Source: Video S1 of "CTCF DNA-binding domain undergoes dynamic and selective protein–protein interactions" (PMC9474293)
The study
The authors ask whether individual domains of CTCF, a DNA-binding protein that organises chromatin, take part in protein–protein interactions. They use the optoDroplet assay in living human HEK293T cells, as well as purified proteins.

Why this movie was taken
It is part of the basic optoDroplet test of the DBD. Cells were transfected about 24 h earlier with the CTCF DBD (zinc fingers 3–7) fused to mCherry and Cry2, a light-responsive module (opto-CTCF DBD). In the assay, blue light (488 nm, 1 s pulses) is given repeatedly, and mCherry is imaged at 561 nm (200 ms exposure) on a spinning disk confocal microscope. The single grey panel shows fluorescence, taken to be the mCherry fusion; the authors measure this signal in the nucleus. No drug is mentioned for this movie. The printed clock runs from 0 to about 10 min over 101 frames, about 6 s apart. A scale bar is drawn, but its length is not stated.

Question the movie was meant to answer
Does the distribution of the opto-CTCF DBD protein in living cells change during blue-light stimulation, and if so how and when?

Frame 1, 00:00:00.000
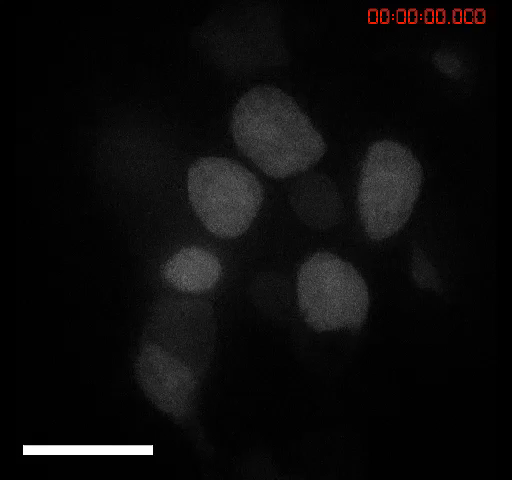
These HEK293T cells hold opto-CTCF DBD mostly in their nuclei, where it is spread evenly before light-driven assembly has had time to show. Zinc fingers 3–7 are the part of CTCF that reads its core DNA motif. Their affinity for DNA, and probably basic residues or an added signal that promote import, would explain why the mCherry signal fills the nuclei while most cytoplasm stays nearly dark. The lower left cell is an exception: signal also fills a cell-shaped body that surrounds its nucleus and narrows into a thin process, so this is probably cytoplasmic protein. It is about as bright as the dim central nucleus, which gives a natural comparison of compartments at similar apparent level.

The Cry2 module is the switch. In other work, blue light excites its flavin cofactor and Cry2 self-associates into small oligomers, which fall apart over minutes in the dark. mCherry-Cry2 alone stayed largely diffuse in HEK293T cells (PMC13604679), so the assay asks whether the DBD adds enough weak contacts, with itself, other proteins or nucleic acid, to turn oligomers into visible condensates.

At clock zero, no nucleus contains distinct foci; the grain looks like camera noise, although assemblies below the resolution limit would be missed. Nuclei differ several-fold in brightness, as expected from uneven transfection, though some dim ones may lie out of focus. Since assembly depends on concentration, these differences provide a built-in comparison of dose.

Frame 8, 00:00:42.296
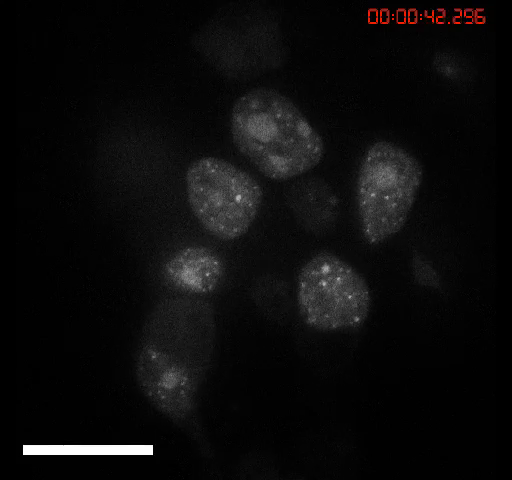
Light-driven assembly is under way: the opto-CTCF DBD protein already in these nuclei is gathering into local clusters, far too fast for new synthesis. By 6 s, broad patches emerge in the uppermost nucleus and one compact focus appears in the lower right nucleus. Small foci become evident by about 24 s and multiply by 42 s in most of the brighter nuclei. Nucleoplasm between them dims while mean nuclear signal hardly changes, as redistribution predicts.

The protein seems to enter two kinds of site. The large, rounded patches are probably nucleoli, where rRNA could hold Cry2-linked zinc fingers more tightly once they become multivalent; no nucleolar marker confirms this. They do most of their filling within these 42 s. The small foci, scattered through the nucleoplasm, are probably oligomers growing through DBD contacts, perhaps seeded on chromatin.

The dim central nucleus gains only a small diffuse patch at its edge, from about 18–24 s, and no distinct focus yet. Patch filling may therefore need less protein than focus formation. Without Cry2 alone for comparison, the DBD's share cannot be isolated here.

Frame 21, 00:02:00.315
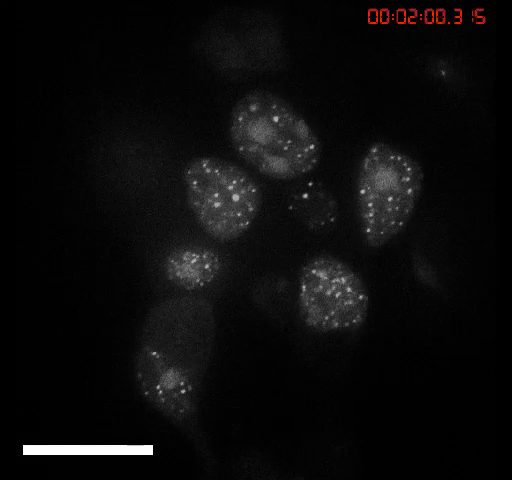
The opto-CTCF DBD assemblies are now growing as well as forming. Foci that were faint at 42 s become brighter and sharper in nearly every in-focus nucleus, while the nucleoplasm dims. In the four large bright nuclei, mean nuclear signal stays within about 5% of its starting value as the nucleoplasm loses roughly a tenth, so growth most likely draws on the dissolved pool and bleaching contributes little.

The dim central nucleus gains its first distinct focus by about 54 s, then several, mostly near its edge. Low expression therefore seems to delay assembly and limit focus number rather than prevent it. Between 96 and 108 s, neighbouring foci there give way to one brighter focus. Fusion is possible, but so is movement out of the optical plane.

The broad, presumed nucleolar patches persist with little further gain, which supports their being a separate binding compartment that filled early. In the lower right nucleus, the early large focus loses its compact shape as smaller foci multiply around it, through either remodelling or nuclear movement.

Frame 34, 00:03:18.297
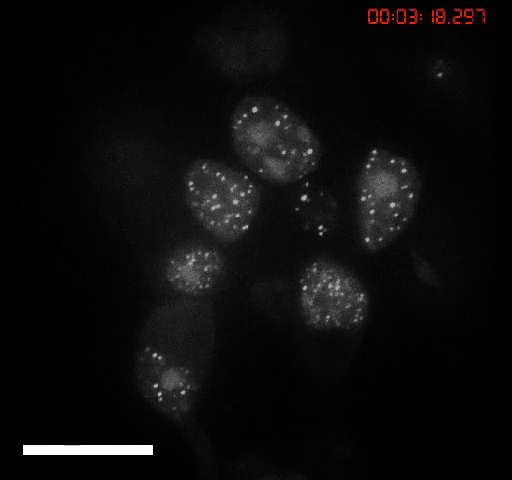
Assembly has moved from rapid appearance of foci to slower maturation. The opto-CTCF DBD foci become more distinct in the uppermost, right and lower left nuclei, while the left nucleus gains more foci of similar brightness and its early dominant focus becomes less prominent. Growth is therefore uneven.

One merger begins at the edge of the uppermost nucleus. Two foci touch at 2:54, separate at 3:00, and are one bright body from 3:06, with a smaller third focus close against it. The contact before joining suggests that these assemblies can fuse, but slowly or only after repeated encounters.

Several bright foci in the uppermost and right nuclei keep roughly the same arrangement for over a minute as their nuclei drift slightly. Surrounding chromatin, or binding of the zinc fingers to DNA, probably restricts their movement and slows coarsening. The lower right nucleus still holds many small, crowded foci.

The dim central nucleus develops a tight group of bright foci at its lower edge. Its brightest upper focus fades at 3:06 and is bright again at 3:18, most simply by moving through the focal plane, which weakens the earlier case for fusion there. The presumed nucleolar patches stay diffuse while distinct foci form mainly around them, consistent with separate compartments.

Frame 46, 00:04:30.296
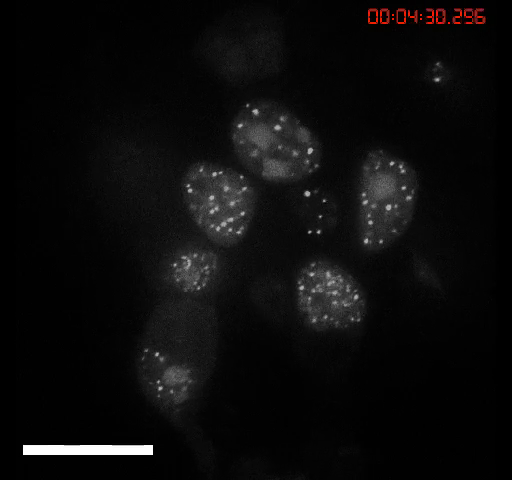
The opto-CTCF DBD assemblies now show that they can fuse. In the dim central nucleus, two upper foci approach and touch at 4:18, form one slightly drawn-out body at 4:24 and a round, brighter focus at 4:30. Their summed signal is roughly conserved, although the brightest foci saturate the display. Joining and rounding within about 12 s suggest fluid contents, more than overlap alone would predict. At the edge of the uppermost nucleus, the merger begun near 3:00 absorbs its small third partner slowly: the body is drawn out at 3:30 and rounded by about 4:00. Fusion speed therefore varies, perhaps with chromatin restraint.

Most other change is rearrangement, with little sign of a new wave of assembly. The uppermost nucleus shows fewer small foci while several bright ones persist, through fusion, transfer of protein or drift through the optical plane. The lower right nucleus remains crowded.

Not every change of number is a merger. At the lower edge of the dim nucleus, one of two separate foci fades at 3:54 and returns by 4:18, most simply by moving in depth. Many close pairs elsewhere stay separate.

The presumed nucleolar patches gain clearer borders in the uppermost and lower left nuclei; a focus shift may contribute. They still do not break into foci.

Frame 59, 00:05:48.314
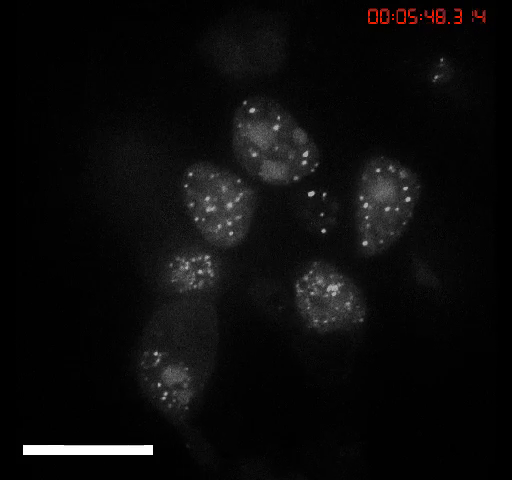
The opto-CTCF DBD assemblies coarsen by occasional fusion, while focus number changes little in most nuclei. In the dim central nucleus, the focus that rounded at 4:30 stays single through this interval, so that fusion lasted. A small neighbour then touches it at 5:42, and the body is drawn out at 5:48. At the outer side of the right nucleus, a close pair stays double until 5:06 and is one bright, elongated body from 5:12, which persists to 5:48. These events fit droplets that join on contact, more slowly in some places than others.

The lower right nucleus behaves differently. Its crowded foci begin to bunch near the upper middle by about 4:54 and form a bright, irregular clump by 5:48, while many foci elsewhere in that nucleus look weaker. The clump has not rounded up, so crowding, loose adhesion or overlap in depth explains it better than complete fusion.

The left nucleus loses many of the closely spaced foci in its lower half by about 5:06 as it becomes less sharp, so a change of optical section is a likely cause. In the dim central nucleus, members of the lower-edge pair fade and return where they stand, which is movement in depth, not merging.

The presumed nucleolar patches remain separate and unfragmented.

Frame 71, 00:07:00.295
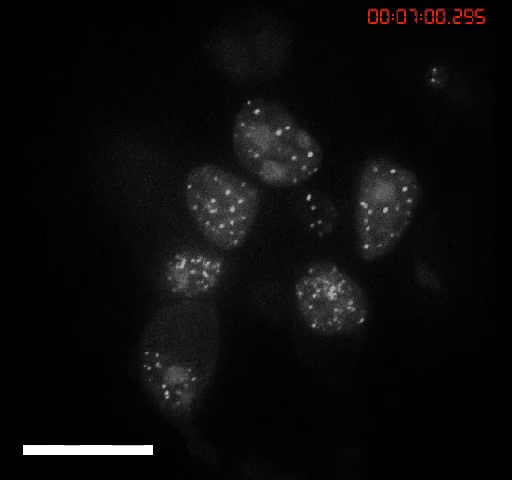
The opto-CTCF DBD assemblies keep shifting and exchanging neighbours, with fusion in some places and loose crowding in others. In the dim central nucleus, the upper focus drawn out at 5:48 becomes compact by 5:54 and round by 6:00, and its small neighbour does not reappear, so this focus has probably absorbed a second partner within about 20 s. It stays single to 7:00.

In the lower right nucleus, the clump loosens into a broader group of foci by 7:00 while spots elsewhere stand out again, so much of it was probably crowding, loose adhesion or overlap in depth, not lasting fusion. Two close foci in the middle of the uppermost nucleus change orientation yet remain separate throughout, which fits local movement within a chromatin mesh that limits coalescence. At that nucleus's edge, the large focus rounds up while a separate smaller neighbour fades by 7:00. The small nucleus below the left one shows brighter, irregular clusters with little change in number, and its nucleolus-like patch stands out again, so its optical section has probably changed.

In the dim central nucleus, the lower-edge focus is bright at 6:48 and largely gone at 7:00, too abrupt for slow maturation and probably movement out of plane. The presumed nucleolar patches elsewhere persist.

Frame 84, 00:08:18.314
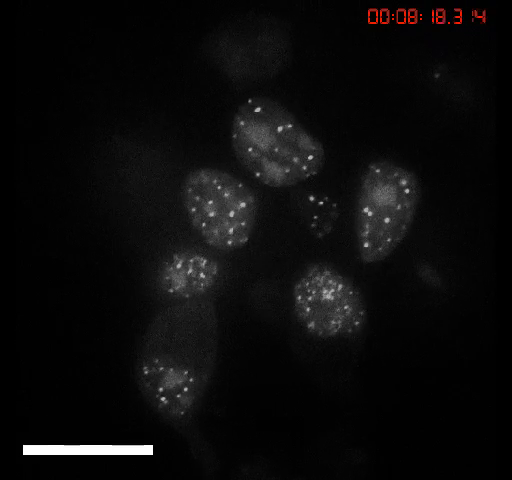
The opto-CTCF DBD assemblies are close to a plateau: protein stays condensed under continued stimulation, but the foci neither multiply as a wave nor collapse into a few large droplets. A clear nucleoplasmic haze also remains in the brighter nuclei, so part of the protein stays dispersed, as expected if Cry2-linked molecules exchange with the foci; exchange is not measured here.

Fusion still occurs. At the inner edge of the right nucleus, two foci press together at 7:06, part at 7:12, join as a drawn-out body at 7:36 and form one compact focus by 7:54. It is still single at 8:18, now lying against a third focus. In the lower right nucleus, by contrast, the upper-middle clump loosens by 7:36, tightens by 7:54 and is granular again at 8:18. More than two minutes without rounding favours crowded or weakly adhering foci there, perhaps held by chromatin. The close pair in the middle of the uppermost nucleus also remains separate. In the left nucleus, a tight group resolves into separate foci while others brighten, so local rearrangement continues.

The dim central nucleus's upper focus fades and returns, most simply by moving in depth. The presumed nucleolar patches persist with softer borders in the uppermost nucleus, so their earlier sharpening was probably partly focal.

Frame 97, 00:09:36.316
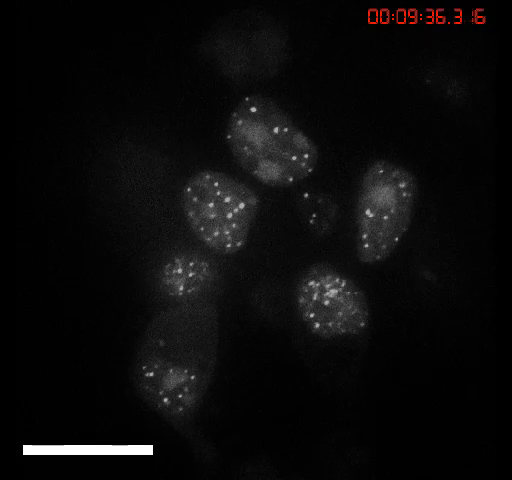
The opto-CTCF DBD assemblies remain near the plateau reached by 8:18, with slow local change and no new wave of nuclear foci. The lower right nucleus draws its brighter foci mostly into its upper half by 9:36. Protein transfer or adhesion between neighbours could produce this, but a shift in optical section could too, and the central group is still irregular.

In the left nucleus, neighbouring foci draw into a short row from about 9:12 and stay distinct, so contact does not quickly lead to fusion. In the right nucleus, the body that fused near 7:54 touches a third focus repeatedly from about 9:06, but two lobes remain visible between contacts and at 9:36. The uppermost nucleus keeps its middle pair separate.

A faint spot appears in the cytoplasm of the lower left cell at about 9:24 and is brighter by 9:36, the first visible assembly there after more than nine minutes of stimulation. It may be a late condensate or a particle entering the optical plane.

The foci of the dim central nucleus weaken after about 9:00, with a few still visible, probably by drifting from the focal plane, since stimulation should favour assembly. The presumed nucleolar patches persist.

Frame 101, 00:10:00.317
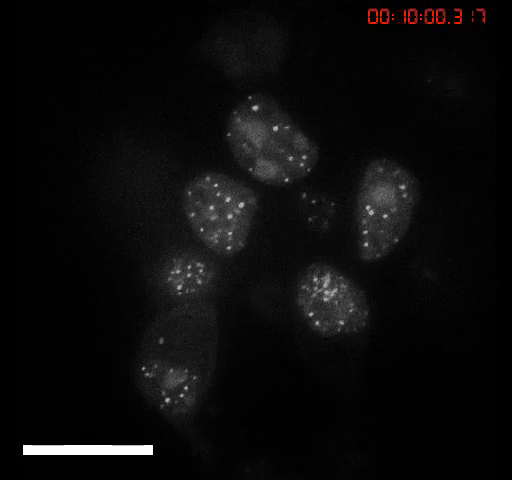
The opto-CTCF DBD assemblies end the movie at their plateau, still numerous, nearly all nuclear and mostly separate under continued stimulation. In the right nucleus, the close pair touches through 9:54 but is clearly two foci at 10:00, so prolonged contact there did not become fusion. In the left nucleus, the middle focus of the short row dims to a faint smear at 10:00 while its neighbours stay in place; it may be leaving the focal plane or giving up protein to a neighbour, and one frame cannot decide.

The cytoplasmic spot in the lower left cell keeps brightening to 10:00 while the surrounding cytoplasm stays even. Late assembly or movement into focus would both fit.

The dim central nucleus shows several faint foci, supporting drift in depth as the cause of their weakening. The lower right nucleus's clump stays irregular and granular, and the presumed nucleolar patches persist.

Overall, the protein redistributes within the first minute, then matures slowly through growth and occasional lasting fusion. Fusion in some places and separate contacts in others fit droplets with some fluidity held apart by chromatin, but this movie measures neither exchange nor reversibility in the dark.

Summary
Opto-CTCF DBD joins a light switch, Cry2, to zinc fingers 3–7. In other work, blue light makes Cry2 oligomerise, so weak contacts made by an attached domain can build visible assemblies. At 0:00 the HEK293T cells hold the fusion protein mostly in nuclei, spread evenly. From 6 s, protein gathers into broad, presumed nucleolar patches and a first focus; small foci are evident by about 24 s and in most brighter nuclei by 42 s. This is redistribution, too fast for new synthesis. Foci brighten until about 2:00 while nucleoplasm dims and mean signal in the large bright nuclei stays within about 5%, so growth draws on the dissolved pool. Foci then mature slowly. A few merge and stay merged: in the uppermost nucleus (about 3:00–4:00), the dim central nucleus (4:18–4:30) and the right nucleus (5:12 and 7:36–7:54). Many close pairs and the crowded lower right nucleus do not coalesce. The right nucleus falls from about 27 detectable foci near 1:20 to about 16 at the end, and the uppermost from about 29 at 2:30 to about 19; drift in depth adds to this. From about 8:18 to 10:00 the system is near a plateau, with protein still dispersed between foci. Local chromatin restraint could explain why fusion is occasional.

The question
Yes, the distribution changes: the DBD fusion goes from even nuclear signal to many discrete foci plus broad patches. The movie answers this clearly for whether, how and when. The 0:00 frame shows no distinct foci, 6–42 s shows onset, 2:00 shows foci in nearly every in-focus nucleus, and 5:48, 8:18 and 10:00 show that they persist. The cause is answered only partly. Timing fits light-driven Cry2 assembly, but without Cry2–mCherry alone, an unstimulated control or a dark recovery period, the movie cannot isolate the DBD's contribution, prove light dependence or show reversibility. In other studies mCherry-Cry2 alone stayed largely diffuse (PMC13604679, PMC8597291). Lasting fusion with rounding supports partly liquid behaviour but does not prove it. A companion movie, apparently a photobleaching test, adds evidence of exchange: bright foci lost during a 15 s gap regrow at the same places within about one to two minutes.

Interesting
1. Broad patches fill within about 42 s and stay unfragmented beside the foci. They may be nucleoli, where rRNA binds clustered zinc fingers. Confidence is moderate for a separate compartment, lower for its identity. Test with a nucleolar marker, RNA polymerase I inhibition and RNA-binding mutants.

2. Some foci fuse and round up within 12–20 s, yet others touch for tens of seconds and part again, notably in the right nucleus. The contents may be fluid while chromatin holds many foci apart; modelling of nucleoli predicts that a chromatin network slows coalescence (PMC8613291). Confidence is moderate, because single planes hide movement in depth. Test with fast z-stacks, labelled chromatin and DNA-binding mutants.

3. The cytoplasm of the lower left cell stays free of foci for over nine minutes, although its brightness matches that of the dim central nucleus, which forms several. Nuclear DNA, RNA or partners may therefore promote assembly. One spot appears there at about 9:24 and brightens to 10:00, possibly late cytoplasmic assembly. Confidence is moderate that this is cytoplasm, low for the cause, as apparent brightness includes out-of-focus signal. Test with a membrane marker, z-stacks and a DBD fusion kept in the cytoplasm at matched concentration.

